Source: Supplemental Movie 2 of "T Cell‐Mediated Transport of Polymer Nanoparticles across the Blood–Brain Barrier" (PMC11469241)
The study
The authors attach 200 nm PEG-coated polystyrene nanoparticles to the surface of mouse activated effector/memory CD4+ T cells by thiol-maleimide chemistry. They test whether these cells could serve as carriers for delivery to the brain, using culture models of the blood-brain barrier and mice.

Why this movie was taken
It belongs to the live imaging of T cells on a TNF-α-stimulated monolayer of primary mouse brain microvascular endothelial cells (pMBMECs) under flow. Exactly which example in the paper it shows is unsure. It has one panel: T cells and endothelium in transmitted light (the paper says differential interference contrast, grey), nanoparticles by epifluorescence (green). The white arrow gives the flow direction (right to left). In this assay wall shear stress is 0.2 dyne/cm² during a 5 min accumulation period, then 1.5 dyne/cm². Frames are 10 s apart; the printed clock (min:sec) runs from 00:00 to 25:10. Scale bar 30 µm.

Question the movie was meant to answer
How do nanoparticle-decorated T cells behave on the endothelial monolayer under flow, and where are the nanoparticles over time?

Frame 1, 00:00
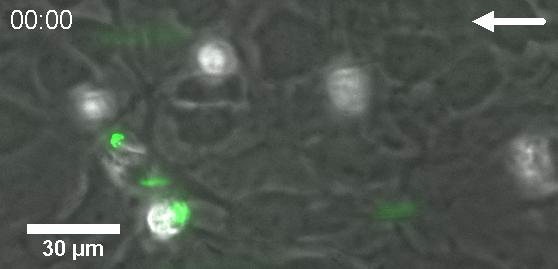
The system is a model of the inflamed blood-brain barrier: a confluent sheet of flat brain microvascular endothelial cells, with T cells carried over it by flow. TNF-α is known to raise endothelial P-selectin, ICAM-1 and VCAM-1. Effector/memory CD4+ T cells roll or are captured on these ligands, arrest through activated LFA-1 and α4β1 integrins, then polarize, crawl and may cross the sheet. The experiment asks whether surface-bound nanoparticles disturb these steps, and whether the cargo stays on the cell.

At this moment T cells are probably being captured during the low-shear phase, although one frame cannot show who is bound. Several are round and bright, as expected of cells that have not yet spread, and some are blurred by motion or by lying above the focal plane. One round cell carries its nanoparticles as a cap on the upstream side rather than evenly over its surface. Nearby, a compact nanoparticle cluster sits at the end of a flatter, irregular body, probably a T cell already spreading. Clustering at one pole would fit cortical actin flow sweeping bound particles toward a uropod, but crawling must confirm which end is the rear. Other T cells show no detectable nanoparticles. Streaks along the flow axis are probably particles, free or on passing cells, moving during exposure.

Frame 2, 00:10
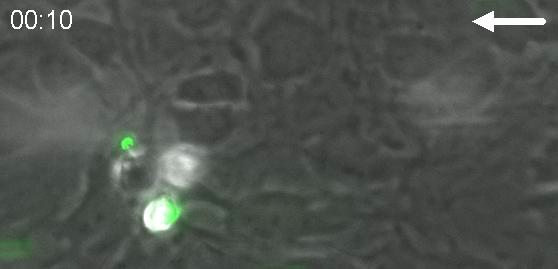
Firm arrest now separates from transient contact. The two nanoparticle-bearing T cells hold their places, while the four round cells without detectable particles have left their positions, so they were rolling, weakly tethered or simply passing. Another round, blurred cell now lies beside the decorated pair. It could be one of the earlier cells displaced downstream, but 10 s sampling cannot establish identity.

The round decorated cell shifts only a micrometre or two and keeps its particle cap upstream, as expected if integrin bonds resist the drag. The irregular T cell is remodelling faster: its body has changed from a ragged strip to a broader form with a dark centre and bright rim, and its particle cluster has moved about 3 µm upstream with it. This supports active, actin-driven spreading, since drag alone would push the cell downstream. The dark centre probably reflects flattening; it does not yet show passage beneath the endothelium. Both clusters remain attached.

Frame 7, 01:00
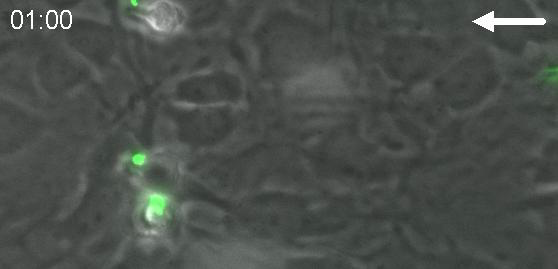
The irregular T cell is now polarized and moving, with its nanoparticles as trailing cargo. Its dark, flat body and a faint, broad lamella extend upstream, while the bright remnant narrows around the particle cluster, which follows by roughly half a cell diameter. Because this movement opposes flow, actin-driven protrusion on integrin adhesions is the likely motor, and the cluster's place supports the uropod idea. Losing brightness in the body while the rear stays bright could mean thin spreading on the surface or early diapedesis; these frames cannot separate them.

The round decorated T cell begins spreading between 00:20 and 00:40. Its bright core shrinks inside a darker skirt, and its particle cap shifts from the upstream flank to the side facing its neighbour, then stays there. Cortical flow or cell rotation could do this.

Undecorated-looking cells still come and go without lasting arrest. A newly appeared T cell has a narrow downstream process with particles near its tip, perhaps a uropod or tether; arrest is unproven.

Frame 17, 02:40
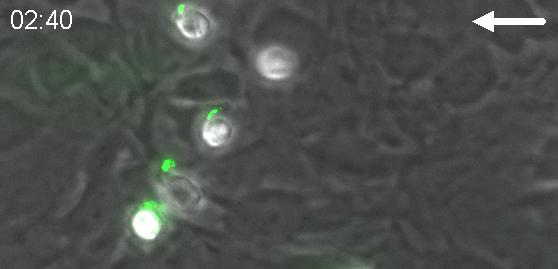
Crawling against flow now involves two T cells, and both carry their nanoparticles at the rear. The T cell with the narrow downstream process, whose arrest was unproven, stays bound and advances upstream by nearly one cell diameter. Its process shortens as the particles are drawn close to the body, favouring a contractile uropod over a passive tether. The flattened T cell also migrates upstream, its cluster following by about 10 µm. Its body remains visible as a thin, pale oval, so diapedesis is still undecided.

The neighbouring decorated T cell reverses its spreading: from about 01:40 it becomes compact and bright, and its particle cap loosens into a crescent along the flank facing the crawling cell. Myosin-driven contraction or partial loss of adhesions could explain this, but it stays attached.

By 02:40 another round T cell with a particle crescent has appeared, probably newly captured, and accumulation continues. Round cells without detectable particles still come and go, but they cannot be called undecorated. At 02:10 and 02:20 T-cell-sized patches of nanoparticle signal pass with no cell body beneath them, so the two images probably catch a moving cell at different instants.

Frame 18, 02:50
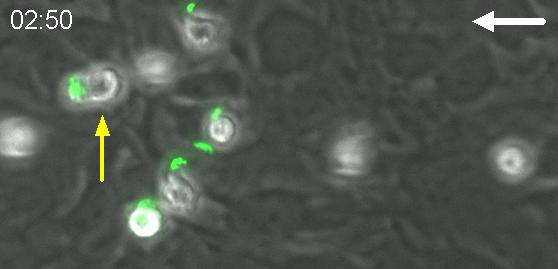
A strongly decorated T cell has now been caught on the endothelium, and it is the one the authors mark with an arrow. Its place was empty 10 s earlier, yet it is already elongated along the flow axis, with nanoparticles packed at the downstream end and a broad, particle-free upstream end. Activated T cells can be polarized before they bind, so the particles were probably gathered at one pole before capture. Firm arrest and a rear identity for that pole still need later frames.

The uppermost decorated T cell loses its bright, rounded look as its body flattens and shifts slightly upstream, with its cluster still trailing; this fits stronger integrin-supported spreading. The recently captured particle-crescent cell holds its place, supporting arrest.

An elongated nanoparticle patch has appeared between two T cells without a body of its own. It is probably cargo on a passing T cell whose body was recorded at another instant, as with the earlier patches; free or shed particles are the alternative. Round cells without matching signal continue to turn over.

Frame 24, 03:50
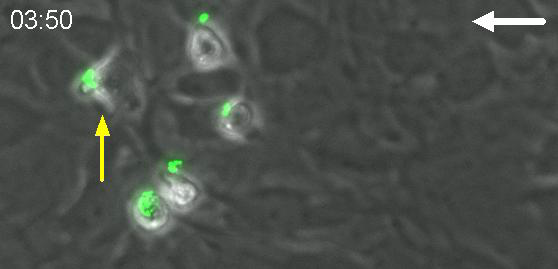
The arrow-marked T cell is now firmly arrested and has switched from spreading to polarized crawling. It stays elongated until about 03:10, shortens into a rounder form, then from 03:40 flattens into a broad, dark front facing upstream. Its bright rear narrows around the nanoparticles and follows by about 4 µm, confirming the downstream pole as the rear. LFA-1–ICAM-1 adhesion probably anchors this actin-driven advance. The dark front could be spreading above the endothelium or already beneath it.

Not every decorated cell arrests. At 03:00 a bright, round T cell with a sharp particle spot over its centre sits just upstream of the recently captured cell, slow enough to appear in both images, and it is gone by 03:10. The captured cell itself flattens within about 20 s and forms an irregular upstream edge by 03:50. The uppermost cell crawls mainly across the flow, its particles trailing, while the bright round cell loses brightness and its particles spread over its body.

The elongated nanoparticle patch was gone by 03:00, so it was passing material rather than cargo left on the endothelium. From 03:10 the round transient cells are absent; the cell supply may have ended or shear risen, yet the arrested decorated cells stay bound.

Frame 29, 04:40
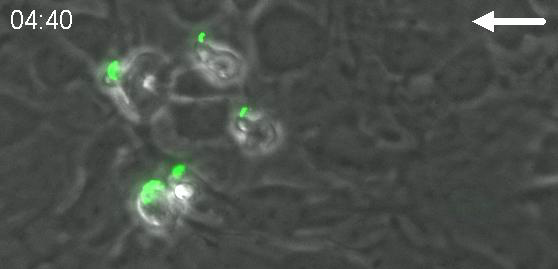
The arrow-marked T cell keeps crawling against the flow while spreading into a broad, dark, thin-rimmed body, with its nanoparticles following by about half a cell diameter. The bright rear persists as a curved band around the cluster, and a small bright spot grows within the dark body from 04:10 to 04:30. This pattern would fit a front moving beneath the endothelium while the rear stays above it, but a very thin lamella on top, with a thicker patch or a ruffle, could look the same.

In the lower pair, the T cell nearer the oncoming flow contracts to a small, very bright core as a faint skirt extends upstream, another possible start of diapedesis. Its neighbour flattens, and its nanoparticles gather on the flank facing away from its bright rim, reversing their earlier dispersal.

The two upper T cells also advance, the uppermost obliquely across the flow, with clusters at their rears. One undecorated-looking cell passes at 04:10, so the supply had not completely ended.

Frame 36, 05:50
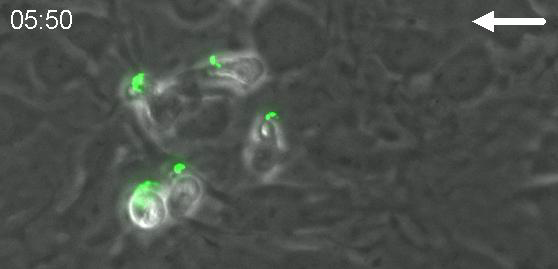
The arrow-marked T cell spreads its front so thinly that it can no longer be traced, which leaves early diapedesis possible but unproven. Until 05:00 its dark body keeps a smooth rim, with the inner bright spot extending toward the front. By 05:20 it becomes angular, and from 05:30 the upstream outline dissolves over two dark endothelial ovals that have been there since 00:00, so the dark areas ahead of it cannot be counted as T cell lobes. A front pushing beneath the endothelium would fit, but so would a very thin lamella on top. The rear remains bright, and its nanoparticles are pulled upstream with it.

The lower cell nearer the oncoming flow weakens my earlier suggestion of diapedesis: its bright core re-expands into a rounded body by 05:20. Its neighbour rounds up too, with particles as a broad cap.

The uppermost cell elongates and turns more along the flow; the other upper cell turns across it. Both keep particles at the rear, although the latter's cluster loosens into small spots. All five decorated cells stay bound through the nominal 5 min shear step, if the clock started with accumulation.

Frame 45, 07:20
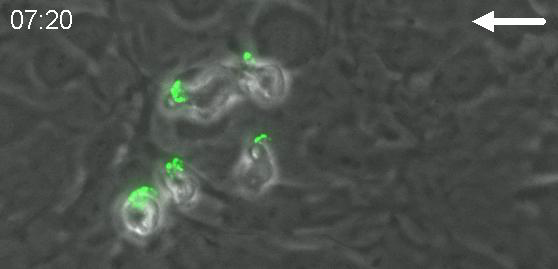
The arrow-marked T cell pulls its spread body together and keeps crawling against the flow, which weakens the case for early diapedesis. Its side band retracts between 06:20 and 06:40, and by 07:20 the whole cell forms a bright-rimmed, elongated body reaching toward the uppermost cell, with its nanoparticles about one cell diameter (13 µm) further upstream. This fits a thin lamella or exploratory protrusion consolidating on the surface, although withdrawal of a front from beneath the endothelium is possible. The endothelial ovals it spread across reappear unchanged behind it.

The uppermost cell also advances upstream but shortens, while the other upper cell creeps across the flow, its cluster drawn into an arc over the rear. In the lower pair, the upstream cell narrows and its cluster loosens into several spots after 07:00, perhaps through cortical rearrangement; its rounder neighbour separates slightly. All five retain their cargo, and no newly arrested cell appears.

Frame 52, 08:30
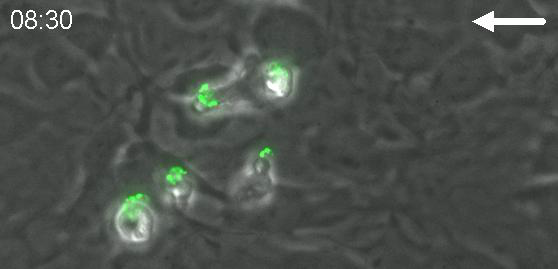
The arrow-marked T cell keeps pulling its nanoparticle-laden rear upstream, by most of a cell diameter, while its front loses its clear outline. By 08:30 two bright bands flank a dark interior that opens toward the uppermost cell. This revives early diapedesis as a possibility, but extreme flattening above the endothelium would look similar.

The uppermost T cell loses polarity as the arrow-marked cell reaches it. Between 07:40 and 08:00 its flat body contracts into a bright, compact one, and its single rear spot becomes a hazy patch that lies over the body by 08:30. Myosin-driven contraction with partial adhesion loss is likely, perhaps triggered by contact, yet it resists the flow.

The other upper T cell stays flat and advances across the flow, its particles trailing at a narrow rear. In the lower pair, the upstream cell's cluster compacts and then loosens again, so its earlier loosening was reversible rearrangement. Its round neighbour slips slightly downstream, suggesting weaker adhesion. All five retain particles.

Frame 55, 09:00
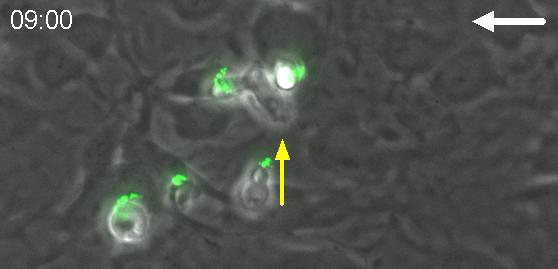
The arrow-marked T cell resolves its ill-defined front into a leading lobe that turns across the flow, past the uppermost cell. Its two bright flanks still open onto an indistinct interior at 08:40. By 08:50 one flank bends sharply into a lobe with a small dark, rounded tip, which broadens by 09:00, when the authors point to it. The nanoparticle-laden rear follows upstream by nearly half a cell diameter. The lobe could be probing the surface or starting diapedesis, and the new pointer does not say which. Because the cells overlap, part of it could also belong to the uppermost cell.

The uppermost cell becomes more compact and very bright while its nanoparticles shift from over its body to the upstream flank, probably by cortical flow or rotation as it repolarizes.

In the lower pair, the upstream cell dims while its cluster tightens into one spot at 08:50, and its rounded neighbour creeps downstream. The other upper cell continues across the flow, drawing in its rear. All five retain their cargo.

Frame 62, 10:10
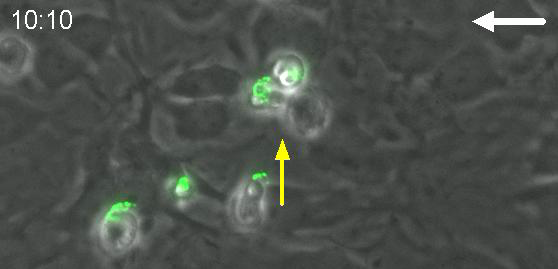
The arrow-marked T cell moves most of its body past the uppermost cell and now looks divided into two parts, the strongest hint of diapedesis so far. Its lobe broadens by 09:20, then becomes a dark, poorly outlined front reaching upstream by 09:40. By 10:10 this is a grey, rounded body upstream, joined by a short neck to a bright rear ringed with nanoparticles, which has advanced about one cell diameter. A body squeezing beneath the endothelium while the uropod stays above would fit; so would a flattened body crawling on top. The continuity with this rear resolves my doubt about whose lobe it was.

The uppermost cell stays compact, and by 10:10 its particles lie over the body. In the lower pair, the upstream cell contracts around its cluster while its neighbour flattens and slips downstream. The other upper cell keeps crawling across the flow.

A new T cell enters from the downstream edge, so it is probably crawling against flow; it shows no particles, although its rear may have been out of view.

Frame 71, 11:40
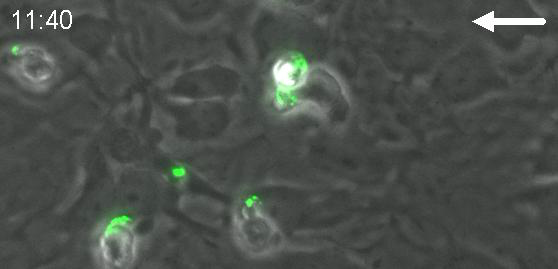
The upstream cell of the lower pair now most probably crosses the endothelium. Its bright core shrinks around the nanoparticles from 10:10 and is gone by 10:50. Over the same half minute a dark, granular body about 12 µm wide, absent before, takes shape roughly 20 µm away across and down the flow. A dark lobe bridges the gap to the cluster by 11:00, and another rounded one pushes along a neighbouring endothelial cell from 10:40. Loss of the bright edge together with this new dark body is what a T cell slipping beneath the endothelium should produce, and a decorated cell in a companion recording changes in the same way. The nanoparticles have lagged at the crossing site, as expected of a uropod, then shift only about 4 µm across the flow. Particles left behind by the crossing cell remain possible.

The arrow-marked T cell pulls its rear upstream by about 8 µm. Its rim fades by 11:20 but returns by 11:40 around a dark crescent-shaped front, so fading alone does not prove crossing.

The uppermost cell stays compact, its particles returning to the upstream flank. The other upper cell and the lower pair's neighbour crawl across the flow, cargo trailing; the neighbour's slipping has thus given way to polarized movement. The newcomer does carry rear particles, previously out of view.

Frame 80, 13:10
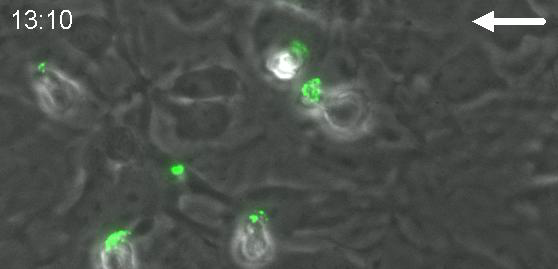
The arrow-marked T cell cycles through contraction and renewed spreading, which weakens the case that it has crossed the endothelium. Its dark crescent front rounds up by 12:00 and contracts to a compact, bright body by 12:20, still linked to its nanoparticle-laden rear. By 12:40 it is flat and dark again, then it pushes obliquely upstream. Myosin contraction alternating with actin protrusion on the surface would explain this, although withdrawal and reinsertion of a front beneath the endothelium remains possible. The rear now pulls clear of the uppermost cell.

The uppermost cell stays bright, but after 12:40 its particles protrude from the flank away from its neighbour and look blurred, perhaps on a uropod raised above focus; early shedding is the alternative.

The probable crossed cell remains as the dark, rounded granular body, and unlike the arrow-marked cell it does not regain a bright rim, which strengthens the diapedesis reading. Its small side lobe has been withdrawn, as a living protrusion beneath the endothelium would be. Its nanoparticle cluster stays almost still, held on an uncrossed rear or detached from the cell.

The newcomer crawls obliquely against flow, and the two lower cells across it, all with particles at the rear.

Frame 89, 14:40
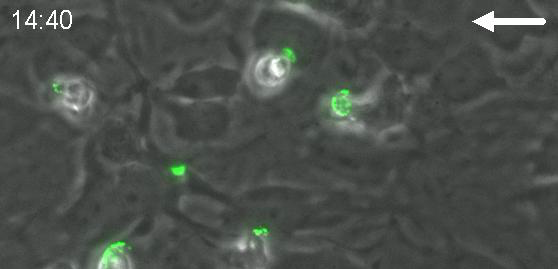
The arrow-marked T cell repeatedly spreads and consolidates its front while hauling its rear upstream by nearly one cell diameter. A round inner body within a wider rim at 13:20 opens by 13:40 into a broad fan whose interior blends with the endothelium. The body closes again at 14:00, then reopens by 14:40. Alternating actin protrusion and myosin contraction would explain this, and the quick returns suggest that the vanishing interior need not mean diapedesis. T cells crawling on this endothelium are known to extend and retract protrusions into it continuously (PMC8121105), so the fan may be probing for a place to cross. The nanoparticles stay packed over a rounded knob, probably the uropod.

The uppermost cell spreads again: its bright core shrinks inside a widening grey skirt, and the body shifts slightly downstream. Its blurred particles gather into a compact cap on the upstream flank by 14:00, which weakens early shedding and suggests repolarization with the flow.

The dark granular body and its fixed cluster both stay in place, so the probable crossed cell is not yet migrating away. The newcomer turns into the flow axis and rounds up. The two lower cells edge out of view across the flow, the right-hand one flattening, particles still trailing.

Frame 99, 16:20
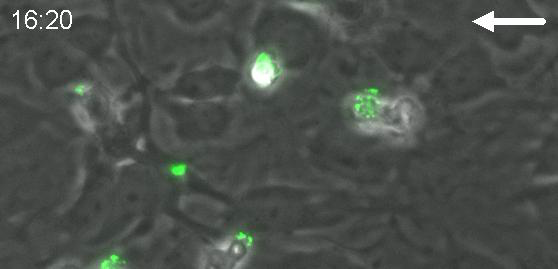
The arrow-marked T cell advances in steps, moving its front and rear out of phase. Its open fan closes into a rimmed body by 15:10, bends obliquely across the flow at 15:30, then swings back into the flow axis. The nanoparticle-covered rear moves upstream at first, nearly stalls from 15:20 to 16:00, then moves again, about 8 µm in all. Adhesions probably hold the uropod until myosin contraction pulls it free. The returning outline again favours crawling over completed diapedesis.

The uppermost cell reverses its spreading: by 15:30 its grey skirt is gone, its body is compact and very bright, and its particle cap is drawn onto the body.

The newcomer flattens and pushes upstream toward the granular body, its outline breaking up by 16:20; thin spreading or early diapedesis are both possible. Bright edges emerge around the granular body, probably where the endothelium is lifted over it, as seen around a crossed cell in a companion recording. Its cluster has not moved. The lower cells continue across the flow, cargo trailing, one mostly out of view.

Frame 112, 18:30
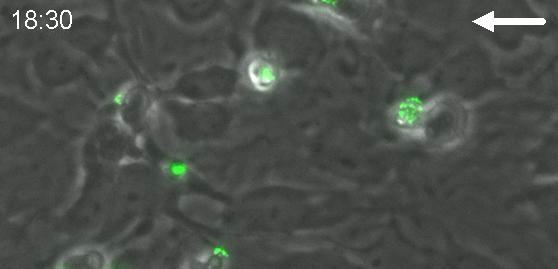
The arrow-marked T cell first stores its advance in the front and then releases its rear. Its front swings obliquely at 16:40 and back into the flow axis by 17:00, while the nanoparticle-bearing knob creeps only about 4 µm by 17:20. The knob then covers about 10 µm by 18:30, behind a broad, dark body that is widest at 18:10. Rear detachment by myosin contraction is likely. The dark body joined by a neck to a bright uropod again resembles partial diapedesis, but its rim strengthens by 18:30, as in earlier spreading cycles.

The uppermost cell stays compact until 17:50, then dims into a bright ring around its particles without changing place, a slight flattening.

The newcomer regains a rimmed outline as it passes the granular body, which weakens its own diapedesis. A pale fringe grows on the downstream side of the fixed cluster from 17:30, so some cell material changes shape beside it. One lower cell now extends downstream, its particles upstream, so crawling is not always against flow. Another T cell enters from the lower edge after 17:10, downstream of the earlier lower cell. More nanoparticles appear at the field's upper edge, probably on another T cell.

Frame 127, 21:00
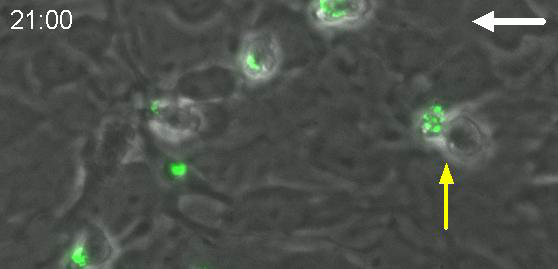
The arrow-marked T cell contracts, then pushes out a new broad front and pulls its rear after it, giving a stronger but still unproven case for diapedesis. From 18:30 to 20:10 its nanoparticle-covered knob advances only 1 to 2 µm, the longest stall so far, while the body shrinks beside it. At 20:10, when the authors point to it, a dim margin spreads beyond the small ringed body. By 20:40 this is a dark, thinly outlined body, and the knob narrows as it moves about 6 µm upstream. Cytoplasm is probably passing through the neck into a front, either beneath the endothelium with the cargo still above or in another surface spreading cycle.

The uppermost cell becomes bright and compact again; after 19:40 it spreads across the flow, particles behind. The newcomer fades near 19:00, then regains its outline and crawls upstream, arguing against completed crossing. The fixed cluster stays put and its pale fringe fades again, while the nearby granular body becomes smaller, darker and irregular after 20:30, so the probable crossed cell is changing shape. The cell from the lower edge proves to be decorated, its particles at the downstream rear as it crawls into view. The cell entering at the upper edge is now clearly a decorated T cell.

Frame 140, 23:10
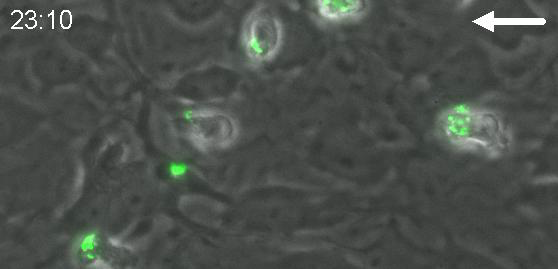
The arrow-marked T cell reunites its front and rear, which weakens my stronger case for diapedesis. Its thin, dark body is barely outlined at 21:20, but by 21:40 it has folded into a bright-rimmed crescent. By 22:00 the narrow neck has broadened, and at 22:30 two bright flanks join body and rear into one elongated cell. After 22:50 this shortens behind a ruffled front. Its nanoparticles stay packed on the rear, about half a cell diameter further upstream. Renewed contraction of a surface-spread front explains this most simply; withdrawal of a front from beneath the endothelium, an aborted crossing, would look the same.

The newcomer crawls upstream by most of a cell diameter, while the uppermost cell elongates and moves across the flow, both with particles trailing. The decorated cell near the downstream edge edges upstream as its dark body loses its outline, perhaps by flattening.

The fixed cluster remains immobile, but a dark, rounded lobe now grows against its downstream side, and the granular body narrows beneath a bright arch of endothelium. Slow remodelling at both places fits a living T cell lying beneath the sheet with its cargo still near the crossing site, although no link between them is visible.

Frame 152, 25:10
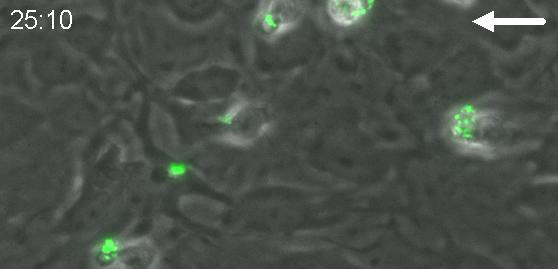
The arrow-marked T cell completes one more contraction–protrusion cycle: its ruffled front shortens into a compact, bright body by 24:10, then reopens by 25:10 into two flanks reaching upstream around an interior that blends with the endothelium. The nanoparticle-bearing rear advances only about 2 µm, so the movie ends with the front extended and diapedesis undecided, though earlier fronts like this came back.

The newcomer's front also opens and closes while its particle cluster advances steadily upstream by most of a cell diameter, so spreading and rear traction can run together. The uppermost cell moves on across the flow and is partly out of the field by 25:10, cargo trailing. The decorated cell near the downstream edge regains its rim while crawling upstream, so its lost outline was reversible flattening. The upper-edge cell stays rounded, and its particles shift toward the upstream flank, as expected if rear clustering depends on polarity.

The crawling cells keep visible cargo to the end. The fixed cluster remains immobile with its dark lobe beside it, while the probable crossed cell stays dark and rimless nearby. The cargo is therefore either on a rear that never followed the body or shed at the crossing site.

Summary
T cells bind integrin ligands on the inflamed endothelium, arrest, polarize and crawl by actin protrusion at the front and, probably, myosin contraction at the rear. Round cells come and go until about 04:10. Their particle load is uncertain because moving cells and their particles are probably recorded at different instants, and one clearly decorated cell also passes without arresting (03:00). Other decorated cells stay bound. The first polarizes by 01:00 and the arrow-marked cell appears at 02:50. By 03:50 this cell has a broad, dark upstream front and nanoparticles at its rear. It then hauls its rear about 120 µm against the flow by 25:10, averaging near 6 µm/min and moving more slowly later. Along the way it repeatedly flattens, contracts and reopens its front. Dark or ill-defined fronts at 10:10, 18:10 and 20:40 resemble partial diapedesis, but the rimmed body returns each time. Other decorated cells crawl upstream or across the flow, and some temporarily round up. One lower cell loses its bright body between 10:10 and 10:50 as a dark granular body forms nearby; it has most probably crossed the endothelium, leaving its particle cluster at the crossing site.

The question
The movie answers much of this. Decorated T cells can arrest, withstand the flow, polarize and crawl for more than 20 minutes (03:50, 09:00, 14:40, 25:10). Their nanoparticles travel with them, mostly clustered at the rear, and shift over the body or to another flank when cells compact (03:50, 09:00). The signal on the arrow-marked cell's rear is no lower at 25:10 than at 03:50, so there is no sign of bulk cargo loss.

A cell in a companion recording without detectable nanoparticles, probably a control, crawls against the flow at about 7–8 µm/min with similar flattening and rounding. Cargo therefore does not abolish normal-looking crawling, but one cell each cannot exclude a modest slowing.

Diapedesis is probable for one lower cell (10:10–11:00), which never regains its rim. Whether its cargo is still attached is not shown, because the cluster stays fixed while the body lies beneath the endothelium. The arrow-marked cell is not shown to cross.

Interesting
1. Particle position follows cell polarity: clusters trail crawling cells and rearrange in rounded ones. Cortical actin flow probably sweeps particle-linked surface proteins to the uropod, where adhesion receptors such as PSGL-1 are known to be enriched in T cells (PMC3619129). I am confident of the pattern but less so of the mechanism. Co-imaging CD44 or PSGL-1 and inhibiting myosin would test it.

2. The arrow-marked cell advances its front and rear out of phase. Its rear stalls (15:20–16:00 and, longest, 18:30–20:10) and is then released, averaging about 8 µm/min before 09:00 but 4 µm/min after 14:40. Slow adhesion release could explain this, as could repeated probing: T cells crawling on this endothelium extend and retract protrusions into it (PMC8121105). I have moderate confidence in the stepping and low confidence in the cause. Tracking many decorated and undecorated cells, with LFA-1 or myosin perturbation, would help.

3. The stationary cluster beside the probable crossed cell may sit on a uropod that never followed, or be shed cargo or particles taken up by endothelium. A pale fringe (from 17:30) and then a dark lobe (from about 21:00) change beside it, which favours cell material there, with low confidence. In the companion recording of a crossing decorated cell, the cluster lags and later moves with the body. Confocal stacks with labelled T cell membrane, endothelial junctions and endosomes would distinguish these.

